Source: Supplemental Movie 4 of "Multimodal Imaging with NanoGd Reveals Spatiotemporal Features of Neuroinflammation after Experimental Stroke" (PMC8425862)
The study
The authors test an injected gadolinium nanoparticle, NanoGd, as an MRI probe of neuroinflammation after permanent middle cerebral artery occlusion in mice, and use two-photon microscopy in the same animals to see what lies behind the MRI signal.

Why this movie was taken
It is one of a set filmed in three cortical areas (outside the lesion, border zone, ischemic core), through thinned skull in anaesthetised CX3CR1-eGFP/+ mice. This one is most likely the ischemic core, probably the second session (day 2 after occlusion, about 28 h after intravenous NanoGd), but the day is not confirmed. Green: CX3CR1-GFP cells (microglia and monocyte-derived macrophages). Red: the fluorophore on NanoGd, possibly with some autofluorescence; yellow: overlap. Single panel, 10 frames; stacks were taken about every minute, in fields about 420 µm wide. Drift was corrected. White arrowheads, white arrows and blue arrows are author marks for different kinds of object. The scale bar is unlabelled.

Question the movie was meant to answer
What do the green cells look like, how do they move, and where is the red signal relative to them?

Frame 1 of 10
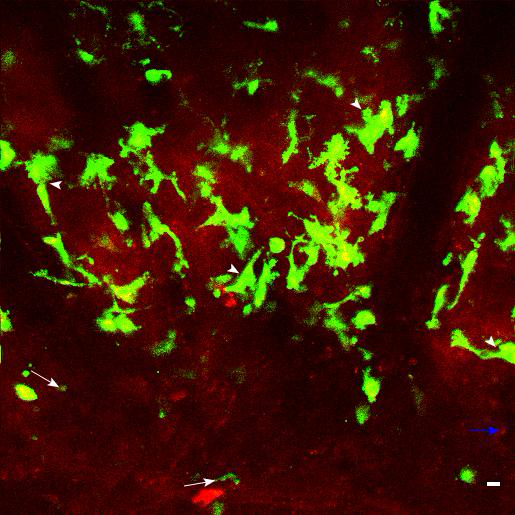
The cortex in this movie has lost its blood supply, and its CX3CR1-GFP cells are the innate immune cells responding to the damage. In healthy cortex these are almost all microglia, evenly spaced, with small bodies and fine branches that constantly survey the surrounding tissue. After arterial occlusion, dying neurons release signals such as ATP, the blood-brain barrier leaks and blood monocytes enter. These can become macrophages that also express CX3CR1, so GFP alone cannot separate them from microglia. NanoGd injected into the blood can reach phagocytes by leaking into the tissue or by riding in with monocytes that took it up earlier. The movie asks how these cells move and whether they hold the probe.

The surveying network is already gone here. Most cells are thick, with stubby or ruffled edges, or stretched into spindles, and one is nearly round, which fits activated, phagocytic or migrating cells. They crowd together centrally, leaving the tissue below sparsely populated. Microglia are known to become scarce in infarct cores (PMC6513908), so local loss is one explanation, perhaps with recruitment to the centre; the NanoGd haze is also brightest where the cells crowd, so uneven optical access may add to the contrast. Small GFP-positive scraps may be fragments of dying cells.

NanoGd-channel signal overlaps GFP in several cell bodies, suggesting uptake, although bright GFP bleeding through could mimic this. It also fills compact GFP-negative bodies, perhaps other phagocytes or autofluorescent debris; the tip of the central arrowhead cell already touches the upper lobe of one. A diffuse haze is consistent with leaked probe.

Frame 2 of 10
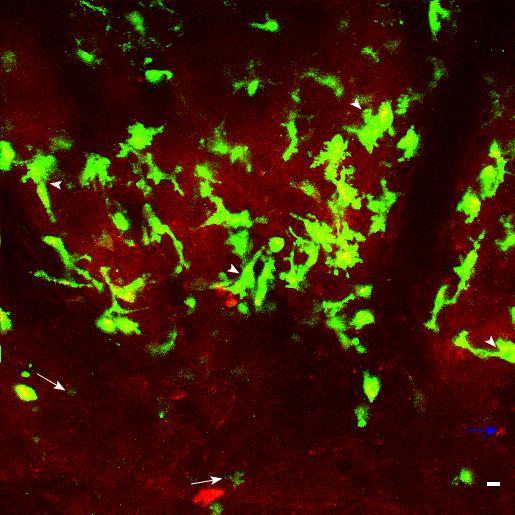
The immune cells in this infarcted tissue are alive and working along their edges, while most bodies stay in place. Over roughly one minute, the large cells of the central cluster redraw their ruffles and stubby processes. One cell at its flank pushes out a short upward process, and farther right a spindle cell's process now appears to meet its neighbour. The central arrowhead cell extends its foot across the upper lobe of the NanoGd body it was touching, so overlap of the two signals grows. Such rapid changes probably reflect actin-driven probing of debris and neighbours, even though the fine surveying branches are gone. The rounded cell barely changes.

Two small, dim GFP-positive objects, marked by white arrows, behave differently. Each shifts about 6–8 µm while nearby cells stay put, so residual drift is an unlikely cause. That speed suits crawling leukocytes, perhaps infiltrating monocytes, so my earlier reading of small GFP scraps as cell fragments is weakened for these two. A third, unmarked compact body about 10 µm long that lay beside the right-hand spindle is gone, and the spindle now bulges on that side; a small cell may have moved against it, or simply left the imaged depth.

The brightest GFP-negative NanoGd bodies hardly move, so they could be resting phagocytes or debris.

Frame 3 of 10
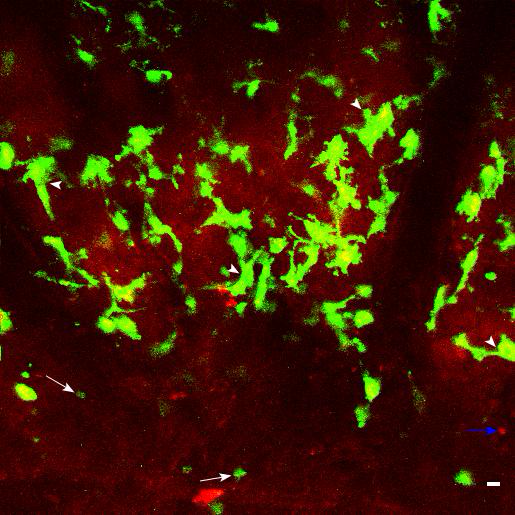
The immune cells are reaching toward one another while staying rooted, and this interval gives clear examples. At the right flank of the central cluster, one cell lengthens its upward process as the neighbour above grows a tail down toward it, nearly closing the gap. A ruffled cell in the cluster also swings out a curved arm toward the same flanking cell, whose lower end has drawn to a point. Growth from both sides suggests that they sense a shared cue, perhaps ATP or debris between them, though chance probing could also bring tips together.

The previously rounded cell becomes angular without leaving its place, so it is probably a living cell changing its cortex rather than an inert, dying one.

Both white-arrow objects keep going, by about 5–6 µm. The upper one holds the course its arrow points along, while the lower one contracts and shifts off its arrow's line. This persistence strengthens the case for crawling leukocytes. Near the right-hand spindle, the bulge is gone and a compact GFP body of similar size now lies on the opposite side, roughly 27 µm away. One fast leukocyte passing the spindle would explain both, but the sampling is too coarse to prove they are the same cell. The GFP-negative NanoGd spot at the blue arrow stays put, showing no sign of migration so far.

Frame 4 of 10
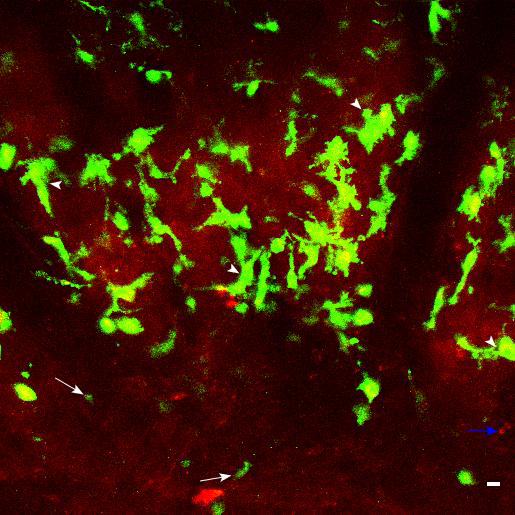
The activated cells are trading contacts rather than building lasting ones, and they withdraw arms as readily as they extend them. At the lower edge of the central cluster, two limbs that met at their base come apart, leaving a bulb-ended cell on a thin stalk beside a shortened limb. They may be two cells that briefly touched, or one cell releasing a branch. The flanking cell and its upper neighbour keep a gap, and the curved arm that reached toward it has shrunk, so last interval's shared-cue idea loses support and transient probing fits better. On the cluster's left side, another cell gains a continuous bent arm where separate GFP pieces lay, so some of my "scraps" were probably parts of living processes.

The upper white-arrow object advances about 8 µm. The lower one stretches obliquely to roughly 17 µm, as crawling leukocytes do. The compact GFP body that had appeared beyond the right-hand spindle is no longer in view, so it was seen there only once. The main NanoGd spot at the blue arrow stays in place, and a second, smaller speck shows up about 7 µm from it, possibly brought in by a focus change.

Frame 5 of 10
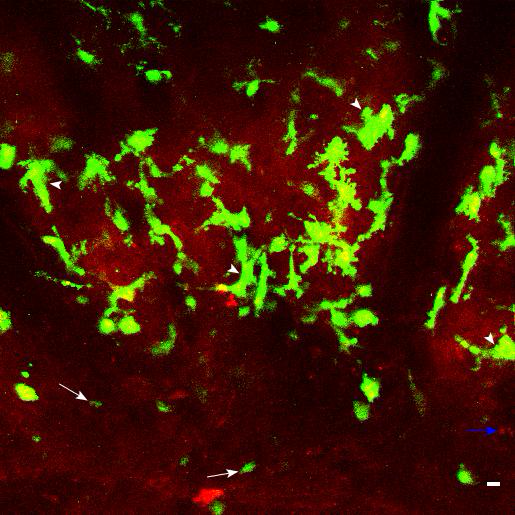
The activated cells keep their bodies in place while rapidly rebuilding their arms. The bulb-ended cell on the thin stalk opens its tip into a splayed foot with several short toes, as expected if actin pushes out several protrusions at once, perhaps to explore or grip debris. The cell flanking the cluster thins its upper process and now appears to join its neighbour's tail, while its lower tip reaches the ruffled cell below. The gap I stressed last time was therefore temporary, though a projected stack cannot prove membrane contact. Nor does contact bring back the shared-cue idea, since the bent arm on the cluster's left breaks up again, and the process of the arrowhead cell at the far right thins.

The upper white-arrow object advances about 8 µm. The lower one moves only about 4 µm and becomes more compact, fitting a crawling cell pulling in after stretching. The NanoGd specks at the blue arrow fade without travelling, perhaps through a focus change.

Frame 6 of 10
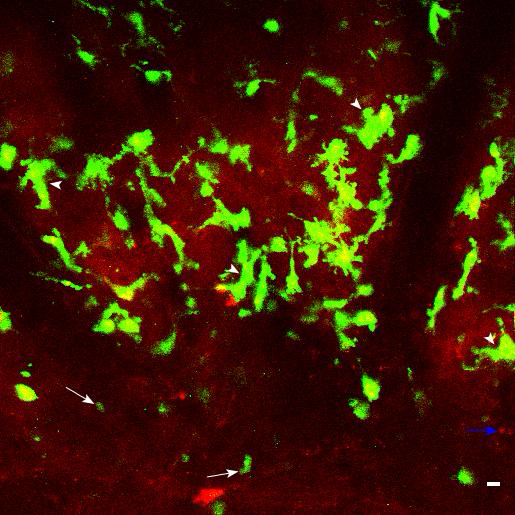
The arms of these activated cells extend and collapse within a minute or so, as expected of probing, while most cell bodies stay anchored. The stalked cell pulls most of its splayed toes back into a compact wedge, so last interval's foot did not become a lasting grip. On the cluster's left, the bent arm looks continuous again as a thin strand; its repeated breaking and rejoining may partly reflect parts of it dipping out of focus. Farther down, two rounded cells keep an arched bridge between them but separate from the NanoGd-overlapping cell above. A small cell near the upper edge finishes drawing in its tail, which has shortened step by step from the start, so its length has halved from about 27 to 13 µm and it is now nearly round.

The central arrowhead cell has overlapped the upper lobe of the NanoGd body since the second frame. It now lowers a blunt lobe against the lower, GFP-negative part as well, which could be early engulfment, but no uptake is visible.

The upper white-arrow object advances about 4 µm. The lower one barely advances and elongates to roughly 17 µm across its earlier path, suggesting a crawling cell pausing to turn. The main blue-arrow spot brightens again in place, favouring a focus change over loss of NanoGd.

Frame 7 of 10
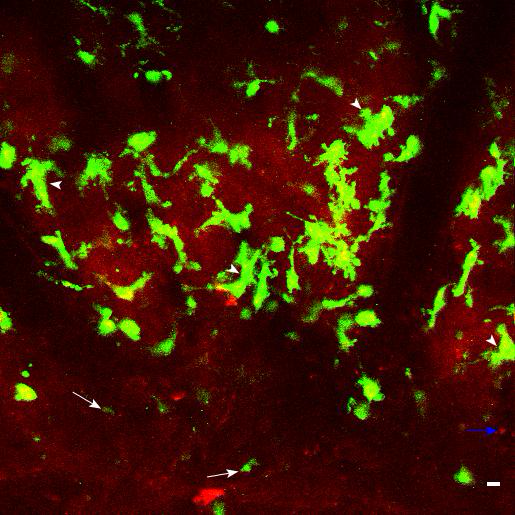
The activated cells are breaking links as readily as they make them, and the clearest losses are in processes that had lasted several frames. The far-right arrowhead cell pulls in most of its thick sideways process, leaving a thin, interrupted thread with detached pieces. The two rounded cells lose their arched bridge, leaving a short knob on one, and the flanking cell separates from its upper neighbour. These losses favour brief contacts over a stable network.

Beside the central arrowhead cell, a separate GFP bead appears just beyond the overlapped upper lobe of the NanoGd body. The faint line leading on from there for roughly 20 µm looks stronger. Parts of this line were visible in earlier frames, so it is more likely a thin process coming back into focus or refilling than a new one. The NanoGd body is neither enclosed nor moved, so engulfment remains unproven.

The upper white-arrow object resumes at about 7 µm. The lower one stays put but swings its long axis obliquely, which fits the suggested turning without yet showing a new direction of travel.

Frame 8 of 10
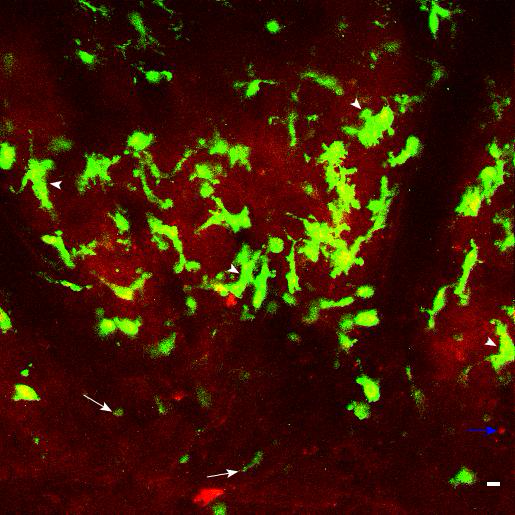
The central arrowhead cell is thickening its contact with the NanoGd body, as a phagocyte would if it were wrapping a target. Its foot gains GFP-positive lumps over the body's upper part, where overlap increases, while the distant beaded line becomes patchier. The lower part stays GFP-free and in place, so partial covering, or simple overlap in depth, fits better than completed engulfment.

Other activated cells redistribute their edges. The left arrowhead cell draws in much of its ruffled margin and sends thin processes upward and to its outer side, so these cells can still make slender extensions. The far-right arrowhead cell becomes smoother and more compact. The flanking cell swings away from its upper neighbour and thickens its lower link to the ruffled cluster, while the two rounded cells now meet side to side.

The upper white-arrow object makes its longest step, about 10 µm. The lower one stretches to roughly 20 µm along its oblique axis, its far end leading and its rear near the arrow, supporting a crawling cell setting off on a new heading.

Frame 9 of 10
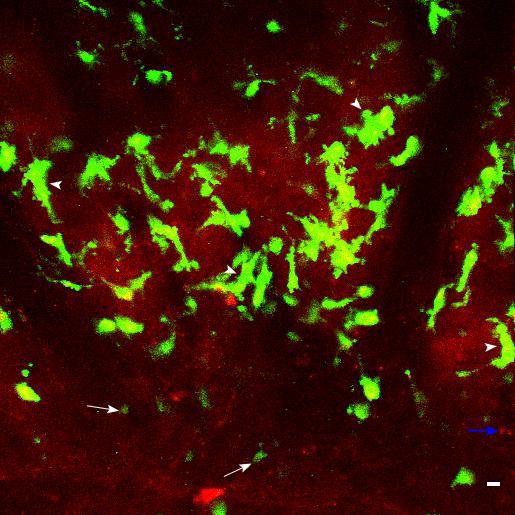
The lower white-arrow object completes a stretch-then-contract step, the cycle expected of a crawling leukocyte. Its leading end holds its ground while the trailing end is drawn up, shortening it from about 20 to 13 µm and moving its centre about 5–6 µm along the new heading. This turns last interval's oblique stretch into real travel. The upper object advances about 4 µm, with its path bending slightly.

The central arrowhead cell smooths its lumpy foot into a continuous tapered process passing the NanoGd body. More of the body's upper part is now GFP-free, so my suggestion of wrapping is weakened; the cell may be sliding past or briefly probing it.

Elsewhere, anchored cells shift their extensions. The left arrowhead cell's outer process thins into separate pieces while its lower tail lengthens, and the flanking cell broadens and forks its upper end. The far-right arrowhead cell's thick process is not restored, but a thin thread with a bright tip now reaches about 25 µm from its body. The main blue-arrow spot remains in place, while the fainter speck seen near it changes position.

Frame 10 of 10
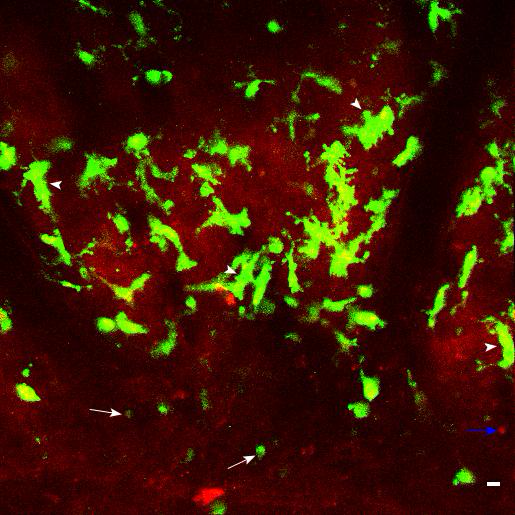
The activated cells end the movie as they began it, anchored but restless. On the left of the cluster, a long cell gathers its knobby toes into a compact wedge. The stalked cell instead roughens along its length, adding side knobs as its upper end breaks into pieces. The ruffled cluster exchanges its pointed lower tip for a blunt edge while putting out short side fingers, and the two spindles at right lose the process between them. The left arrowhead cell's lower tail dims without clearly shortening, perhaps slipping out of focus. Such reversals suggest repeated actin-driven probing without relocation.

The lower white-arrow object rounds up to about 10 µm and advances roughly 4 µm, as expected late in a crawling step. The upper one also moves about 4 µm but dims, perhaps leaving the imaged depth. Both remain candidate infiltrating leukocytes, since GFP cannot settle their origin.

The central arrowhead cell's process still crosses the upper NanoGd body, whose lower part stays uncovered and in place, so engulfment was never shown. The blue-arrow signal is again a single compact spot at the same site, supporting a stationary NanoGd deposit or cell.

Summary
In this infarcted cortex, CX3CR1-GFP cells respond to damage in two ways. Most are thick, ruffled or spindle-shaped microglia or macrophages that stay in place and probe by extending and withdrawing processes, probably through actin. In roughly 9 minutes, many links formed and broke within a few frames. The stalked cell splayed its foot (frame 5, about 4 min) and then gathered it in (frame 6). The central arrowhead cell touched a NanoGd body from the start, overlapped its upper lobe from frame 2, covered most of that lobe (frame 8, about 7 min) and then smoothed into a process crossing it. The lower lobe stayed uncovered, so no engulfment was shown.

The second group is small and motile. The upper white-arrow object travelled nearly 60 µm, about 6 µm/min. The lower covered about 33 µm net along a path of roughly 42 µm, pausing, turning (frames 6–7) and advancing by stretching and contracting (frames 8–10). An unmarked small body in the sparse lower tissue creeps about 14 µm. A compact body seen on either side of a right-hand spindle (frames 1 and 3) may be one faster cell. These are probably leukocytes. The main GFP-negative NanoGd bodies stayed put.

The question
The movie answers partly. Cell form and motion are clear: stout, activated-looking cells lacking the fine surveying network (frame 1), anchored bodies with changing processes (frames 2–10), and two small travelling objects (all frames). The position of NanoGd is less clear. Its channel overlaps several GFP cell bodies, fills stationary GFP-negative bodies beside the central arrowhead cell, at the lower edge and at the blue arrow, and forms a diffuse haze (frames 1 and 10). The travelling objects show no clear NanoGd, beyond a faint excess over the haze in the upper one.

The companion movies help. In what appear to be the outside-lesion fields, equally saturated GFP cells carry about half the NanoGd-channel excess over their surroundings, so bleed-through alone is a weaker explanation here; autofluorescence, display scaling and depth overlap still leave uptake unproven. Cells there and on one side of the apparent border fields keep branched processes, so the stout forms go with the lesion. GFP cannot separate microglia from macrophages, although in another stroke model few blood-derived CX3CR1 cells had arrived by day 2 (PMC5097435).

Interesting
The upper traveller's route is almost straight (net distance about 95% of its path), while the lower one pauses and turns. The straight path could mean chemotaxis, guidance along a fibre or vessel, or patrolling inside a vessel; patrolling monocytes in microvessels elsewhere move at roughly 9–17 µm/min (PMC5742122), somewhat faster than this. I am confident of the motion, but not of the cause. CCR2-RFP mice with a dye-filled lumen would show the cell type and whether it is inside a vessel.

Not all process loss reverses. The far-right arrowhead cell loses a thick process of about 30 µm, mostly between frames 5 and 8, and shows only a thin thread in its place (about 25 µm in frame 9). A small cell near the upper edge shortens steadily from about 27 to 13 µm by frame 6 and stays round. This could be a switch in state, early injury or a change in depth; beaded, broken-looking processes are known in dystrophic microglia of the infarct core (PMC6513908). My confidence is moderate; longer imaging with a death dye would help.

Elongated cells on the right lie along a dark band with little GFP or NanoGd haze. They may be perivascular cells beside a vessel; elongated CX3CR1 cells do line vessels after stroke (PMC5097435). In the outside-lesion and border movies the large vessels shine in the NanoGd channel, whereas this band is darker than the tissue, so it could be a vessel without flow, or the shadow of one above. A companion movie that looks like the same field shows the same band and a bright GFP-negative body at nearly the same place on the lower edge, which would suit a lasting deposit or autofluorescence better than a wandering cell. My confidence is low; a second lumen dye and depth-resolved stacks would test it.

